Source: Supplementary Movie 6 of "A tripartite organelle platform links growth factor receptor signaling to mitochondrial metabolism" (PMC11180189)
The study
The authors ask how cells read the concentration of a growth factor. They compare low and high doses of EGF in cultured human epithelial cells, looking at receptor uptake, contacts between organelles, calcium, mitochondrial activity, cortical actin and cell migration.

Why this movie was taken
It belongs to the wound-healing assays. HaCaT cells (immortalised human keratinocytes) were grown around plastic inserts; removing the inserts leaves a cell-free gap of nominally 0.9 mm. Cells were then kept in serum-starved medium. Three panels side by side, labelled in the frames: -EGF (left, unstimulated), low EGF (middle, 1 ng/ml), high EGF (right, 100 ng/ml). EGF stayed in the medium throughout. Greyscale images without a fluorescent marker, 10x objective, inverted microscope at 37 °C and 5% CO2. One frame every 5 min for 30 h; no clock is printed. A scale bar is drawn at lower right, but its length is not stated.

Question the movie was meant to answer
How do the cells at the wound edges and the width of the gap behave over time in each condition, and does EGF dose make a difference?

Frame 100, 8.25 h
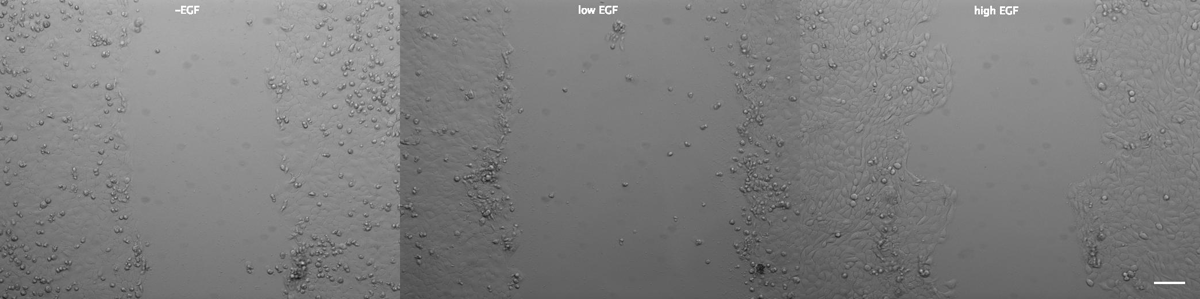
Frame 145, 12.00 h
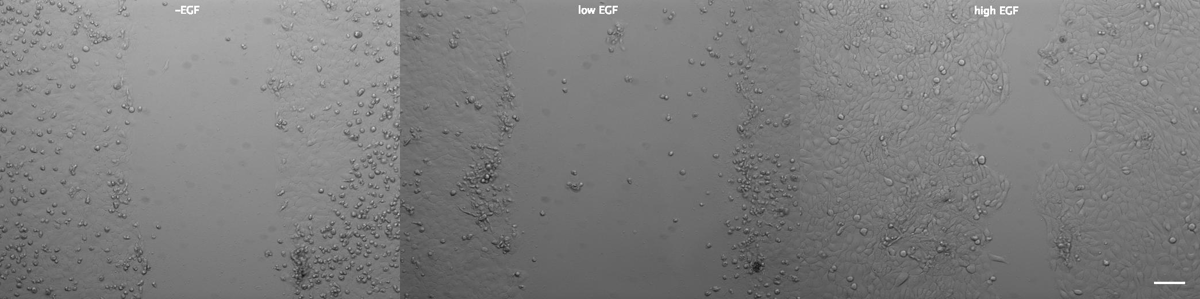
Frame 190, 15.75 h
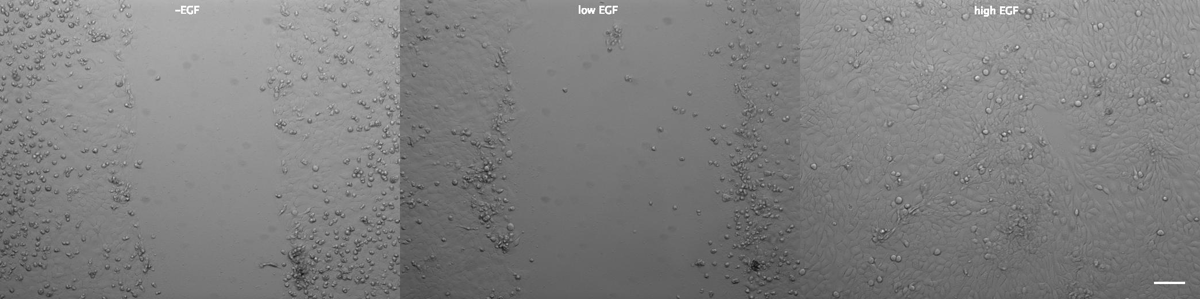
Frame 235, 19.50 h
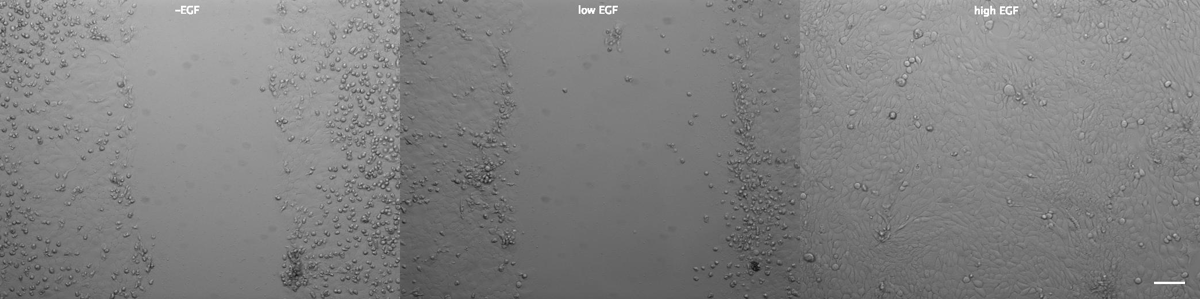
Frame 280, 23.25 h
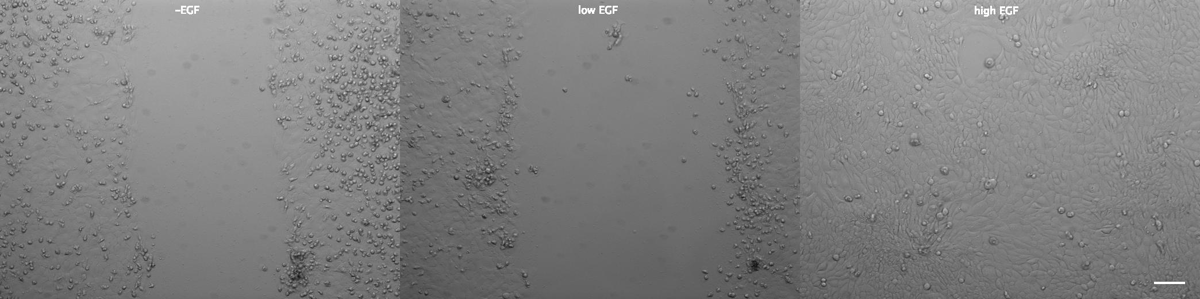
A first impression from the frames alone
Confluent flow after healing is at least as fast as the wound-closing front. Seen: the upper near lobe advances at about 0.4 to 0.5 scale-bar lengths per hour between about 5 and 12 h. After closure, bulk flow is about 0.6 to 0.7. A small dark speck riding with the layer in the close-up from 18.0 to 22.25 h moves steadily at about 0.6, with no obvious pauses. Known: epithelial monolayers commonly slow as the gap closes and density rises. Inference: high EGF may drive a flocking state for which the wound only sets direction, so closure time would reflect motility rather than a wound response. A fully confluent layer may also lose the drag of dragging followers at a front.

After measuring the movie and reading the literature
EGF-driven cell sheet keeps flowing after gap closes
In the single high-EGF field of this movie the skin-cell layer did not stop when the gap filled but streamed on as one sheet, faster than the wound edge had advanced; such flow is already known in unwounded EGF-treated layers of these cells, and whether closure itself adds speed is untested.

The movie cannot separate EGF timing from closure: it has no unwounded high-EGF field, no washout and only one wound. Its clock is also in doubt. Fig. 7e appears to show the same high-EGF field, but labels as 24 h an outline that the movie reaches near frame 145, or 12 h at the stated 5 min per frame. Speeds below use the movie's clock; absolute values may be half, while comparisons stand.

What is seen is clear. The left edge advanced at 0.47 scale-bar lengths per hour, the right at 0.32, and the last opening closed between 16 and 17 h. At 16.5 h, 478 of 493 flow windows moved faster than the left edge had, and at 22.5 h 451 of 483 still did; by 28.5 h it was 245 of 405. Seven of seven tracked dark bodies moved without pausing. Static neighbouring panels, a pinned cluster and curved flow rule out drift.

Measured alike, the contrast between front and bulk shrinks. Far behind the left edge, cells already moved at 0.63-0.70 while the gap was open. At a fixed place on the left, speed rose in 7 of 8 blocks, from 0.59 to 0.70, but velocity towards the wound rose in only 3 of 8. Rows that closed late peaked in total speed before they closed. These results favour a flow that builds with time in EGF.

Other results oppose that reading. Followed material gained rightward speed in 184 of 184 tracers, and rightward speed peaked after closure in all three row bands. Those tracers also moved to mid-field and spent longer in EGF, so a release at closure is neither shown nor excluded. The right sheet reversed in 85 of 85 windows, yet it began to turn before the fronts met, so capture on contact is not shown either.

The source paper stops at an open wound and does not discuss later flow. Closest is a study sharing an author: unwounded HaCaT layers flock at 100 ng/ml EGF, not at low dose, after hours. An earlier study found that EGF alone can mobilise unwounded sheets. What remains new is one field in which this flow outlasts closure and one side reverses.

The observation is confirmed for that field. Flocking is the likely explanation (about 65%) and is not new; loss of drag and a wound-set direction are untested.

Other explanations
1. Release at closure (loss of opposing edge or follower drag). For: the two measurements above. Against: speed rose before closure in late rows and no rightward gain on the far left; tracers moved to mid-field, so time, place and closure are confounded. About 15% as main cause, 45% as contributor.
2. Density or pressure-driven displacement after collision, as in PMC9276766. For: the left sheet's direction wins, right sheet 85 of 85 windows reversed. Against: the right sheet was already turning before contact (leftward -0.25 at 11.0 h, -0.06 at 12.0 h, downward flow rising to 0.36; tracked gap still fully open to 12.2 h); density could not be measured. About 5% main, 30% contributor.
3. Flow entering from elsewhere in the well, wound direction coincidental. For: right sheet turned before contact and downward flow arose there. Cannot be excluded with one field. About 12% main, 30% contributor.
4. Measurement mismatch (edge displacement against cell flow): explains part; at one place and method the speed gain is about 19%.
5. Stage drift or floating debris: below 3%.

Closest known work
Nearest: PMC12866692 (opened; Sigismund is an author): confluent, starved, unwounded HaCaT with 1, 10, 100 ng/ml EGF and PIV. Same: only high dose triggers flocking, delay of hours, millimetre correlation, raised order, RTN3 dependence. Left as new here: flow outlasting wound closure, reversal of one side, and front versus bulk compared in one field.
PMC6131553 (opened): unwounded HaCaT sheets move collectively after serum, mean up to 37 µm/h; EGFR inhibitors abolish it, EGF 10 ng/ml alone suffices. The movie gives about 80 µm/h on its stated clock or about 40 on Fig. 7e's clock (bar 100 µm inferred).
PMC9276766 (opened): colliding sheets; wider or denser displaces the other. Differs: no EGF, boundary motion stops, matched pairs reverse symmetrically.
PMC13290391 (opened): HB-EGF speeds and straightens motion of an expanding sheet, edge and bulk forces; no post-closure analysis in passages read.
PMC9371707 (opened): whole-sheet displacement in confluent HaCaT after serum.

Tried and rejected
Rejected: stage drift; round-body bias; PIV bias. My earlier wording that the right sheet "turned around at first contact" is withdrawn: turning began before contact. My earlier statement that the movie field closes faster than Fig. 7e's example is withdrawn. Dropped: density from texture scale, uninformative. Front tracker unreliable at the right edge in the first 2 h, after 13 h, and for gaps under about 13 px, so front speed uses 5-12 h and contact time is about 12.3 h. Local peak times vary: late rows peak in speed at 14.0 h, early rows at 14.5 and 16.0 h, so time alignment is weak evidence. Tracked dark bodies may sit on the sheet and are secondary.

